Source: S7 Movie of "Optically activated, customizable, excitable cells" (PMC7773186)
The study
The authors engineer HEK293 cells with light-controlled signalling parts, delivered by BacMam viruses, as a live-cell platform for testing fluorescent calcium and voltage sensors. The cells here ("Kuhl-CKNaCx") carry bPAC (a blue-light-activated enzyme that makes cAMP), a cAMP-gated CNG cation channel, the potassium channel Kir2.1, the bacterial voltage-gated sodium channel NavD and the gap-junction protein Connexin-43.

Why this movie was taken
It tests a voltage sensor in these cells. The grey signal is ArcLight, a green genetically encoded voltage indicator that dims when the membrane depolarises and brightens when it hyperpolarises; it is also pH sensitive. The light exciting ArcLight also stimulates bPAC continuously. Widefield imaging. Four image areas from the same well are combined in a 2 x 2 layout; the caption does not say how they were chosen or whether they were recorded at the same time. Printed clock 0 to 995 s, 200 frames, about 5 s apart. Scale bar 15 µm.

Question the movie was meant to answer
Does ArcLight fluorescence change over time in these cells, and if so, in which cells, where in the cell and with what timing?

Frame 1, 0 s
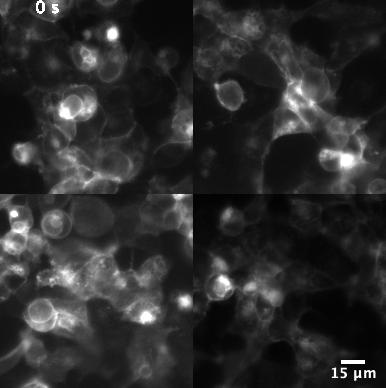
These HEK293 cells, normally electrically quiet, have been given the parts of an excitable cell. Kir2.1 should hold the resting membrane near the potassium equilibrium potential. Blue light drives bPAC to make cAMP, which opens the CNG channel; the inward cation current should depolarise the cell until NavD opens and amplifies it into a spike. As NavD inactivates, Kir2.1 can pull the voltage back down, and Connexin-43 junctions could pass current, and cAMP too, between neighbours. Because ArcLight's excitation also drives bPAC, there is no unstimulated baseline: the experiment asks whether continuous cAMP production yields a lasting depolarisation, repeated spikes or nothing, and whether touching cells change together.

At this first moment ArcLight outlines many cells and lines their contacts, as expected for sensor in the plasma membrane, where it can report voltage. Much also sits in bright internal clumps and rings, probably protein held in the secretory pathway or in vacuoles, which should not follow surface voltage. Most cells lie in touching clusters, so coupling is possible but not shown. Some are rounded and very bright, perhaps stressed or overexpressing. Brightness differs widely between cells, mainly through expression and overlap in widefield, so one frame cannot reveal membrane potential; only changes within each cell can.

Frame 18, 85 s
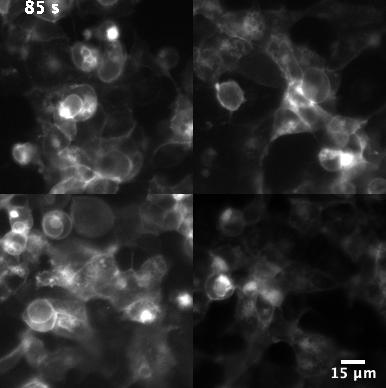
Single cells already change their ArcLight brightness within the first 85 s, while most of the field does not. The oval cell below the very bright body brightens over its whole outline by about 7%, mostly in one step between 40 and 50 s, and then stays bright. That would fit a hyperpolarisation, perhaps Kir2.1 pulling the cell to a more negative voltage, although a rise in cell pH would look the same. In the second area, the triangular cell at the lower end of the cluster begins to dim at about 50 s and has lost nearly 10% as this interval closes, without changing shape; this is the direction expected for depolarisation. The large rounded cell and the elongated cell in the same cluster do not follow it, so any coupling is weak or incomplete.

Other outlines and internal clumps stay within a few per cent. A drop at exactly 85 s falls on all four areas and on cell-free background together, so it is not a voltage signal. Cells therefore seem to act individually, probably because they carry different mixtures of parts. There is no dark baseline, so these changes cannot be tied to the onset of light.

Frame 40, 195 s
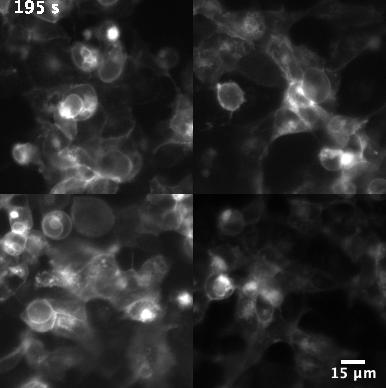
One cell is now slowly gaining ArcLight signal, while others lose it. In the central cluster of the dimmest area, a granular cell has brightened steadily since about 70 s and is more than 20% brighter by 195 s, while the field as a whole has faded by about 5%. A gradual hyperpolarisation is the simplest voltage reading; a slow pH rise or sensor delivery could contribute. The triangular cell, already dimmed, holds until about 160 s and then dims again by several per cent, and a thin process-bearing cell in the third area loses about 10%. The oval cell keeps its earlier gain.

Opposite changes at the same time in cells under the same light argue against lamp drift or bleaching as the cause. In other HEK cells, ArcLight loses 30-40% for a 100 mV depolarisation (PMC4242678), so these would be moderate shifts, and internal sensor dilutes them. Changes lasting a minute or more are far slower than a sodium-channel spike; they probably follow slow shifts in cAMP, calcium or the balance of CNG and Kir2.1 currents.

The isolated rounded cell keeps its size, while the bright patch at its corner shrinks and the fine projection below it becomes clearer.

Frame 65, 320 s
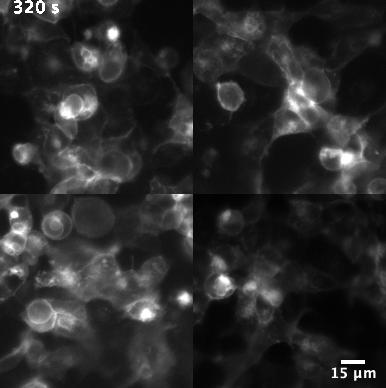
The slowly brightening granular cell in the dimmest area now reverses. It peaks at about 260 s and loses about 15% over the next minute, with its granular pattern unchanged, as if a slow hyperpolarisation gave way to a faster depolarisation. A slow climb followed by a quicker fall suggests a relaxation-type cycle, in which inward current builds until the cell tips over, though one turn does not establish a rhythm.

Other cells keep their own timing. In the first area, a faint, flat cell starts to dim at about 240 s and has lost nearly 9% by 320 s. In the second area, the triangular cell recovers by about 8% from 230 s. The bright contact above it brightens by about 6% and looks broader at the same time, so the contact probably shares that cell's recovery, although sliding of overlapping membranes or internal sensor could add to the change of form. The large rounded neighbour stays nearly steady.

The isolated rounded cell keeps its size and outline. The field-wide signal has lost several per cent since the start, so slow fading is present, but it cannot produce these cell-specific reversals.

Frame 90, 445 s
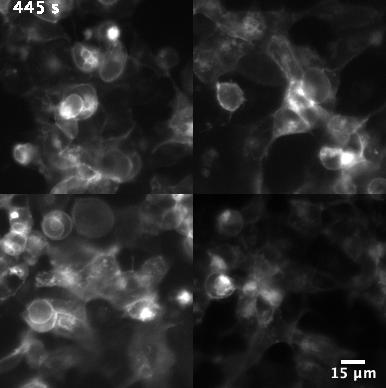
The elongated cell at the upper end of the main cluster now gives the clearest ArcLight response so far. It begins to dim at about 325 s, loses nearly 20% over its whole body by 385 s, and has recovered about half of that by 445 s. Its outline and internal spots stay in place, so movement or focus is unlikely. The direction is that of a depolarisation and slow repolarisation. CNG current outweighing Kir2.1 would produce it, although a passing acidification of the cell would also dim ArcLight.

The cell changes nearly alone. The large rounded cell that touches it stays almost steady, so either few open Connexin-43 channels join them or the neighbour lacks a response that can be triggered. The fall takes about a minute, far longer than a sodium-channel spike, so NavD may have added to the onset but cannot set this time course.

In the dimmest area, the granular cell reaches a low point and slowly begins to brighten again. The faint flat cell in the first area continues to lose signal without recovery. The isolated rounded cell keeps its size, with only small changes along its edge.

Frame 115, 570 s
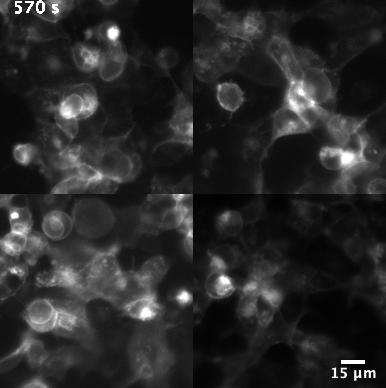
The granular cell in the dimmest area completes a second cycle. It brightens by about 15% from its previous low to a peak at about 525 s and is dimming again by 570 s. Its two turns downward are about 280 s apart, so this cell probably alternates slowly between a more negative and a more depolarised state under continuous light. Slow feedback on cAMP or calcium, for example through phosphodiesterase, could set such a period; nothing here measures either.

The elongated cell in the main cluster keeps recovering and is back near its brightness before 325 s. Reversibility argues against bleaching, loss of sensor or cell damage as the cause of its dimming. In the dimmest area, a separate cell below the cluster drops by about 7% between 510 and 535 s and holds there, while in the first area the clump-filled round cell fades by about 8%. These changes begin at different times, so each cell seems to follow its own balance of currents, or of pH.

The isolated rounded cell keeps its size and short points on its cluster-facing edge, with no swelling or large blebs.

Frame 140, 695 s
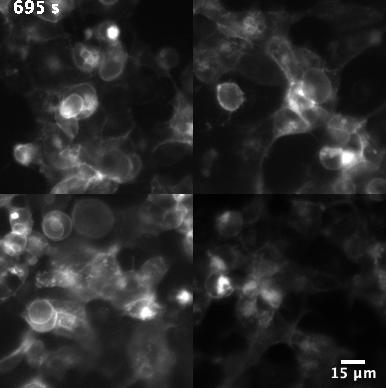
Several touching cells of the main cluster now dim together, the first shared response. The triangular cell leads, reaching half of its fall at about 640 s; the contact region follows at about 670 s and the elongated and large rounded cells at about 685 s. Losses run from about 15% in the triangular cell to 7% in the elongated one, while the isolated cell and the cells beyond it do not dim, so a focus or lamp change is unlikely. A shared depolarisation through Connexin-43 is plausible. Current would cross between cells in milliseconds, so a lag of about 40 s better suits slow spread of cAMP or calcium, or independent cells reaching threshold; the overlap of cells in widefield also blurs the order.

In the first area, the clump-filled round cell dims over its whole area from about 640 s. In the dimmest area, the granular cell ends its second fall and starts upward again, and the cell below the cluster has regained its signal.

Another cell there does change shape inside: its bright internal mass becomes compact and upright around a clear pocket, probably by movement of vesicles or vacuoles.

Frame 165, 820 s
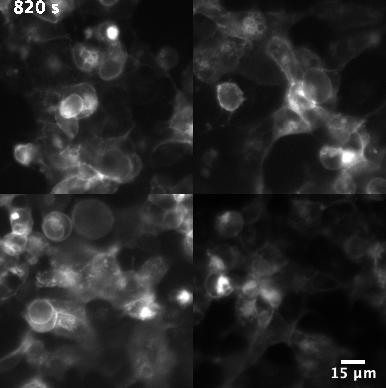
The clump-filled round cell beside the oval cell goes through a deep ArcLight response. It reaches its lowest level at about 750 s, roughly 20% below its level at 635 s, and is brightening again by 820 s. Its rim and internal mass dim together. Widefield places surface membrane above and below the mass, so a depolarisation could do this, but acidification would also dim internal sensor and is harder to exclude here. The adjoining oval cell dips by about 5% between about 760 and 790 s and recovers, a brief change just after its neighbour's low point that could reflect weak coupling or stray light.

In the dimmest area, the granular cell climbs again, by about 15%. The outlines that become clearer around that cluster therefore come at least partly from the cell growing brighter, as in a renewed hyperpolarisation, and not only from movement or focus.

The triangular and elongated cells of the main cluster stay near their lowered level, so their shared change is lasting. In the third area, a thin process-bearing cell loses about 12% between 745 and 805 s. The isolated cell keeps its size and short edge points.

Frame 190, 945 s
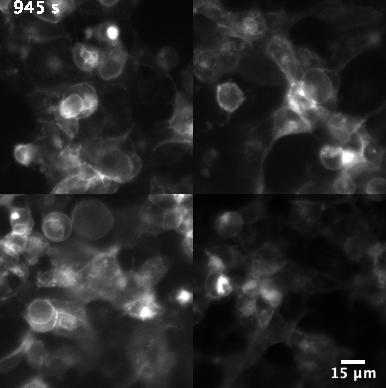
The granular cell in the dimmest area reaches its third and highest peak at about 905 s and then falls steeply, losing about 15% by 945 s. The lower outline of its cluster becomes less distinct because this cell dims. Its downward turns, near 265, 545 and 915 s, are unequally spaced, so the cycle repeats without a fixed period, as expected if slow cAMP, calcium or channel-state changes must build before the cell tips over.

A different kind of response appears in the granular, vacuole-bearing cell near the isolated cell. Part of it dims by about 20% in a single frame at 885 s and again at 920-925 s, each time returning within 5-10 s. Such quick, repeated falls in one cell are the nearest approach to spikes in this recording, and their true depth and duration are limited by the 5 s sampling.

The clump-filled round cell in the first area recovers most of its signal, which shows that its dimming was reversible. The internal mass in the dimmest area keeps the hooked form it already had around a clear pocket, and its host cell stays round. The isolated cell keeps its size and fine lower projection.

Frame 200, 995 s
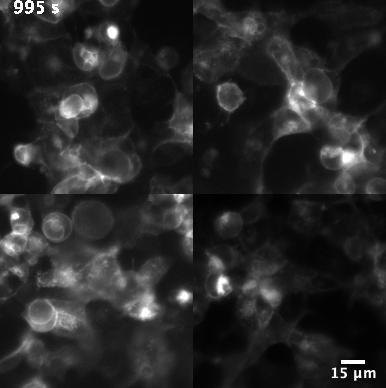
The cells end the recording still changing one by one. The granular cell in the dimmest area continues its third fall, ending about 25% below its peak near 905 s, the largest slow dimming it shows. In the third area, a broad, flat cell that had been almost steady since the start dims by about 10% over its whole body between 960 and 985 s and then begins to brighten. Its shape does not alter, so this fits a depolarisation with early recovery. The triangular cell of the main cluster also dips by about 5%.

Across more than sixteen minutes of light, ArcLight therefore reports reversible, cell-wide changes in a minority of cells, over a field that slowly fades by roughly 10%. Most last from half a minute to several minutes, much longer than a sodium-channel spike, so NavD's part remains unproven. A pH change could mimic them. A pH-insensitive or voltage-dead ArcLight control, cells without bPAC, and a high-potassium calibration would separate these possibilities.

The isolated rounded cell keeps its size and its fine projections, and the hooked internal mass largely keeps its form.

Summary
These HEK293 cells carry a light-driven circuit. bPAC makes cAMP, CNG channels admit cations, NavD should amplify depolarisation, Kir2.1 pulls voltage back toward rest, and Connexin-43 could couple neighbours. ArcLight should dim on depolarisation, but its excitation also drives bPAC, so there is no unstimulated baseline.

From 0 to 995 s, a minority of cells show clear, reversible, cell-wide ArcLight changes of about 5-25% with little change of shape, while many others only fade slowly with the field, by roughly 10%. One granular cell brightens and dims through three cycles. The elongated cell in the main cluster dims by nearly 20% and recovers. Several touching cells later dim together. Changes of opposite sign at the same time, under the same light, argue against lamp drift, bleaching or focus. Voltage is the likely cause, but ArcLight's pH sensitivity leaves another explanation open.

Brief drops at 85 s (all areas) and 355 s (the two lower areas) also affect cell-free background and are recording artefacts.

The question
Yes, ArcLight changes over time, in particular cells and with individual timing. The oval cell in the first area steps up by 7% at 40-50 s. The granular cell in the dimmest area peaks near 260, 525 and 905 s and dims after each. The elongated cell dims at 325-385 s and recovers by about 600 s. In its cluster, the triangular cell, contact region, and elongated and rounded cells dim at about 640-685 s. The clump-filled round cell reaches its low at 750 s; a broad flat cell dims at 960-985 s. One vacuole-bearing cell dips for 5-10 s at 885 and 920 s.

Where: the changes span the cell body with outline and interior together, as widefield would blur them. The slow events last half a minute to minutes; spikes shorter than 5 s remain untested. Dimming cannot be converted to millivolts without calibration.

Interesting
1. The granular cell's cycle, a slow rise then a quicker fall, repeats at unequal intervals of about 280 and 370 s. Slow cAMP or calcium feedback could drive it. Confidence in the cycle is high, in the cause low. Simultaneous ArcLight and cAMP or red calcium imaging, with phosphodiesterase block, would test it.

2. Touching cells in the main cluster dim in order over about 40 s, far slower than electrical coupling. A messenger passing through Connexin-43 is possible, as are independent responses. Gap-junction block would test it. Earlier, the elongated cell dimmed nearly alone.

3. In the dimmest area, an internal ArcLight mass becomes compact and hooked around a clear pocket between about 620 and 695 s, then holds that form. Moving or fusing vacuoles could do this. Confidence in the shape change is high, in the mechanism low; lysosome and Golgi markers would help.

